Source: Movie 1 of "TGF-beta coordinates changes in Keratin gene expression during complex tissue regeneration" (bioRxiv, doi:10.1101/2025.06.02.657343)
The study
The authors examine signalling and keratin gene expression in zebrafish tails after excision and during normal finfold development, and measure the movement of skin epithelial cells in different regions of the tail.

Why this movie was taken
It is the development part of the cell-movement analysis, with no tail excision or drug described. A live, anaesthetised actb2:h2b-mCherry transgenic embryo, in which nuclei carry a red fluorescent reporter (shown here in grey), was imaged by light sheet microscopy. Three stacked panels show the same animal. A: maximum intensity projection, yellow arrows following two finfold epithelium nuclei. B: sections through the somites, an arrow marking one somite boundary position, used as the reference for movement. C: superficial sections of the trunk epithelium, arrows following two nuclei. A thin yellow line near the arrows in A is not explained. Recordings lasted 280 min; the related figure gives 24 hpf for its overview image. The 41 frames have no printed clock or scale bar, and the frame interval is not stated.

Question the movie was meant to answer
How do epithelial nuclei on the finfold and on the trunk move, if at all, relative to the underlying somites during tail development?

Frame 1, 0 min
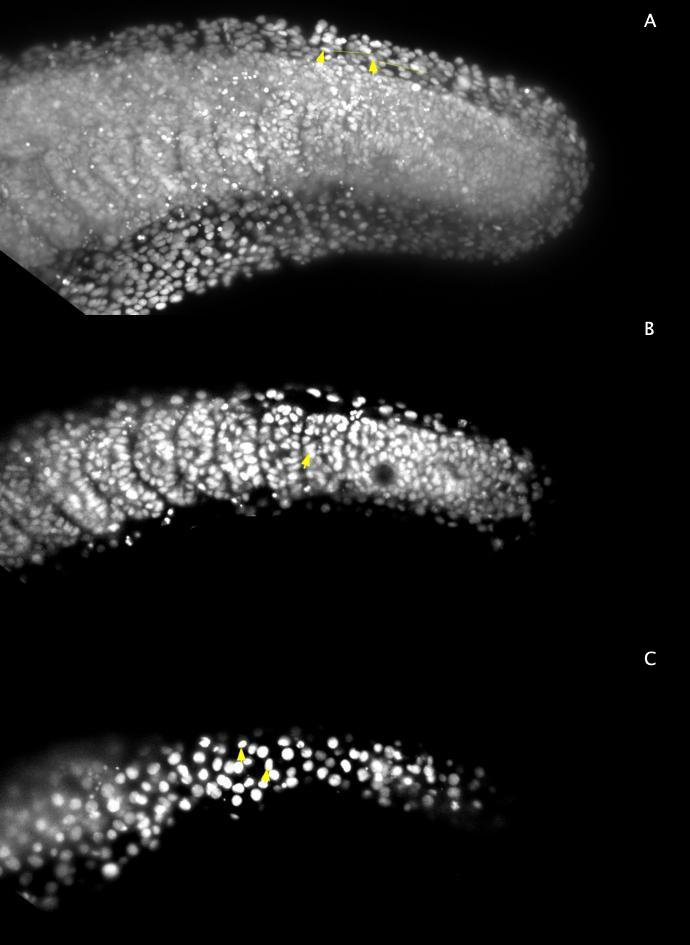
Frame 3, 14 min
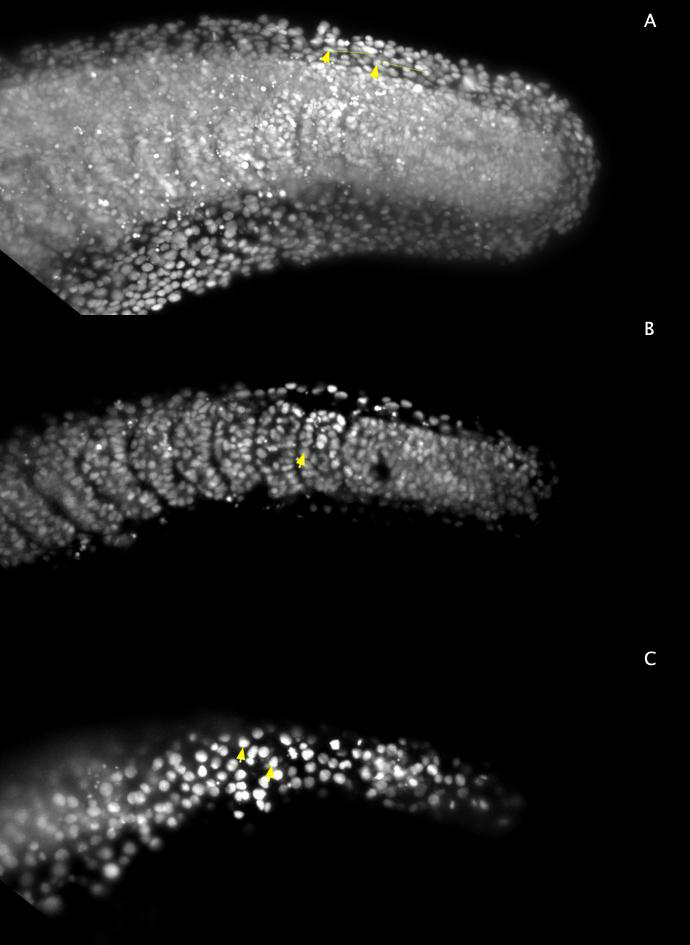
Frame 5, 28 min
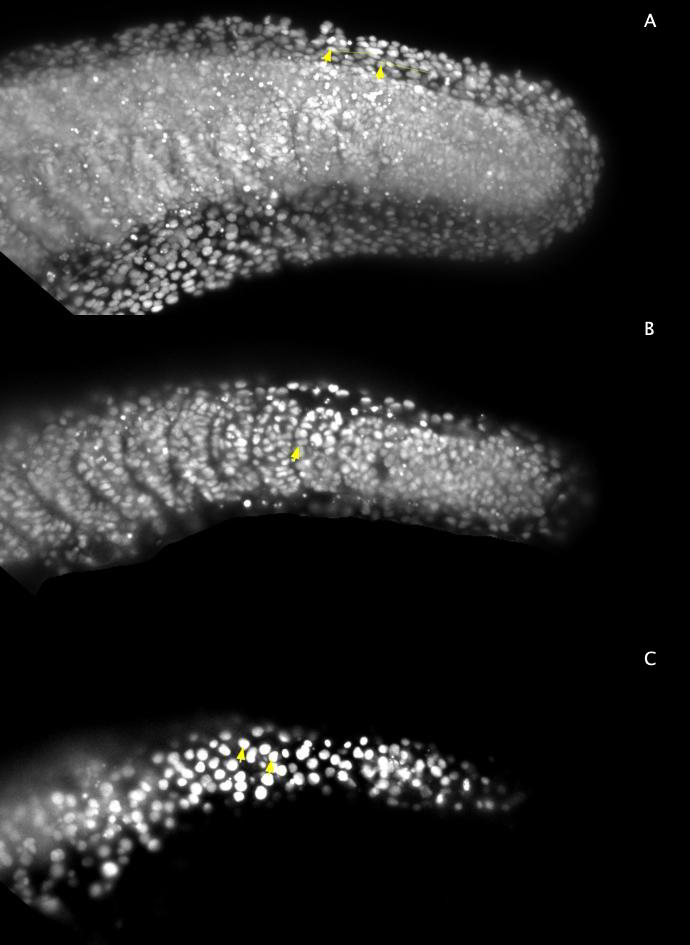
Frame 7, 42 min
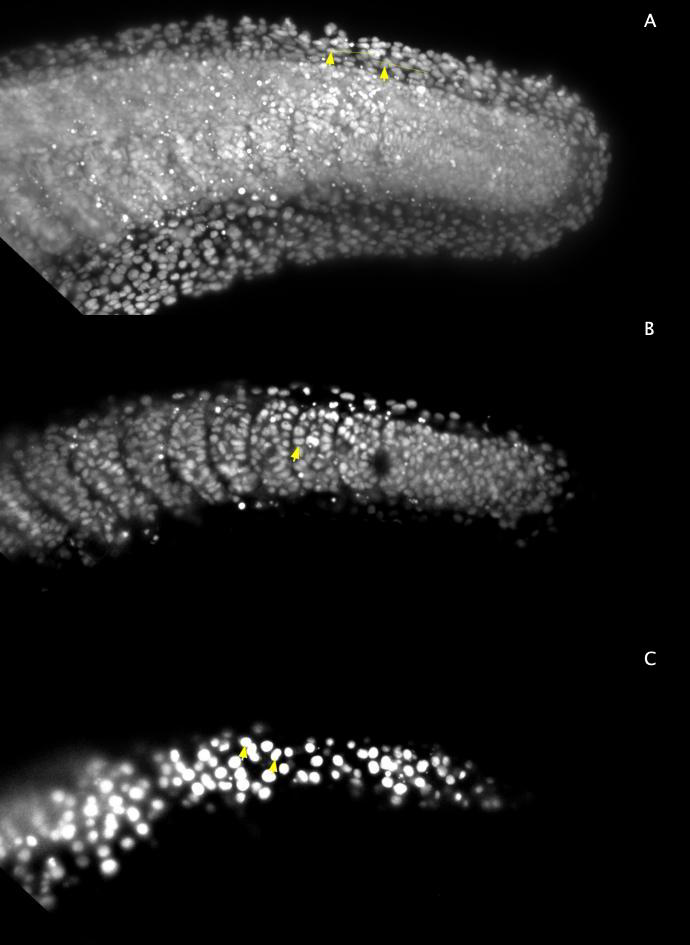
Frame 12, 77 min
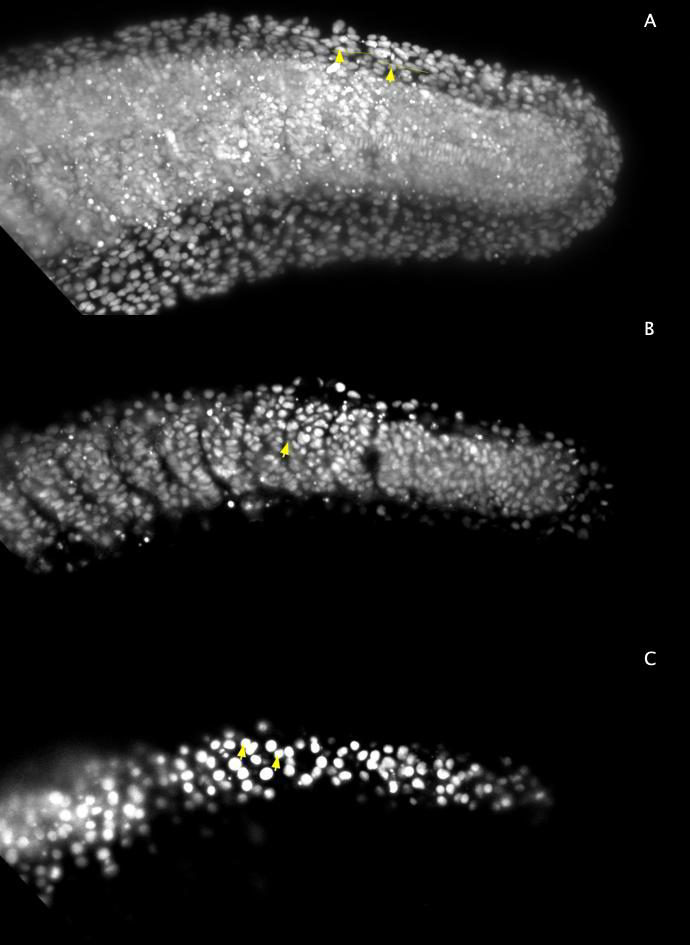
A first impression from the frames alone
Skin is not locked to the somites: both regions shift tailward over the mesoderm, the finfold about twice as far. Seen: the marked boundary drifts headward, the trunk nuclei nearly hold their place and the finfold pair advances toward the tip. Relative to the boundary, the finfold gains roughly nine to ten nuclear widths and the trunk about five. No wound is described, so skin sliding over mesoderm appears to be part of normal tail growth. Inference: a slip plane between epidermis and myotome could supply finfold cells without local proliferation, and later be reused in regeneration. Four nuclei in one animal do not establish the size of the difference.

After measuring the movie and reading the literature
Tail skin slides tailward over the forming muscle
In one uninjured zebrafish embryo every skin nucleus that could be tracked moved tailward relative to a marked muscle-block boundary, and the two marked fin-fold nuclei gained nearly twice as much as the two marked trunk nuclei, a difference the source paper already plots and whose size depends on where along the tail it is measured.

As an uninjured zebrafish tail lengthens, its skin does not stay over the same muscle block. The first reader saw this correctly. Over 280 minutes the marked somite boundary moves 46 px headward, two trunk nuclei move 9 and 12 px tailward and two finfold nuclei 54 and 57 px. Tracking nuclei without the arrows, 21 of 21 finfold and 27 of 27 trunk nuclei advance relative to that boundary, and all 48 still do after a rough correction for the straightening body. This is one embryo with one reference boundary.

The result is the one the movie was made to show. Fig. 9h plots about 66 um for finfold and 25 um for trunk, by eye, from three fish. The text gives a difference of about 15 um/hour; the plotted difference is nearer 9. In this animal the arrows give about 88 and 49 um: the difference agrees with the plot, but both values are higher, for reasons I cannot determine.

"About twice as far" holds for the four marked nuclei, not as a general ratio. The marked finfold nuclei start further tailward. At matched image position the finfold lead is 26-28 px at x 310-410, against about 45 px for the arrows, but 46 px at x 160-210. After axis correction it is 3, 16 and 45 px in successive matched stretches, and only the last, with 7 finfold and 5 trunk nuclei, clearly excludes zero. So finfold skin leads trunk skin towards the tail, by an amount that depends on position and on a crude axis fit.

The reference also moves within the muscle. Boundary traces show mid-height drifting headward more than the dorsal arm, 40 against 15 px, as expected if the somite is becoming a chevron, but tracked nuclei do not establish this: 12.5 px, 95% -2.5 to 27.5. I had proposed that local slip might be equal in the two regions. After merging duplicate tracks the estimate is 73 px finfold and 47 px trunk, with an interval just including zero. The measurement leans against equality, and I now give it 10%.

What is seen is relative movement. A mechanical slip plane, finfold supply without division and reuse in regeneration are untested. The general behaviour has a precedent: axolotl mesoderm shifts headward under an epidermis that nearly stays put. Supplemental Fig. 7 concerns photoconversion in later larvae and does not show this experiment. The finding is real and belongs to the source paper; only a modest caution about axial position and the single midline reference is added.

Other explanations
1. Straightening alone: about 5%. The sign survives axis correction in 48 of 48 skin nuclei, but the axis fit is crude and bends visibly wrongly near the tail end.
2. Marker slip to another boundary: about 5%; spacing to the dark hole is kept by eye.
3. Nuclei sampled at different axial positions explain part of the arrowed gap: about 50%. For: marked trunk nuclei start at x 240-266, finfold at 322-372; at matched x 310-410 the gap is 26-28 px, against about 45 for the arrows. Against: the gap is 46 px at x 160-210 and 45 px at s 50-100 after axis correction.
4. Chevron formation exaggerates the reference drift: about 50%. For: boundary traces to frame 35, -40 px mid-height and -15 px dorsal. Against: tracked nuclei differ by only 12.5 px, 95% -2.5 to 27.5 (4 dorsal, 8 midline).
5. Axial stretch alone: disfavoured near the boundary, since the marked trunk nuclei start headward of it and finish at or tailward of it; it may contribute for distant finfold nuclei.

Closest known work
Nearest is the source preprint 10.1101/2025.06.02.657343 (opened): same animal, same finding, quantified. Nothing of the main finding is left as new; what remains is a caution about axial position and the single midline reference.
Nearest other paper opened: PMC10177618 (passages), axolotl: in all regions labelled mesoderm shifted more anteriorly than the overlying epidermis, whose grafts essentially stayed in place. Same relative sliding; different species, no finfold/trunk skin comparison in the passages read.
PMC5773182 (passages): zebrafish presumptive epidermis moves from the lateral sides into the ventral fin fold. Different direction, no somite reference in the passages read.
PMC3527495 (passages): fin fold epidermis of uncut larvae at 2-4 dpf expands distally along the anterior-posterior axis and sideways. Later stage, no somite reference in the passages read.

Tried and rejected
My first version gave equal local slip 25% on near-equal values from a check, with nuclei counted more than once. Merging duplicates and bootstrapping moved it against equality, so it is cut to 10%.
Boundary tracing fails on the dorsal arm in about frames 39-41, so it was read to frame 35; a by-eye reading at frame 41 (+1.5 px) is not used. Tip tracking saturated. First-pass tracks without closure were dropped. Panel alignment by crop edge was uninformative; offsets rest on the panel letters. Searches showed no other zebrafish paper with this comparison in titles and openings.
Not possible here: 3D tracking, layer identity, more embryos.

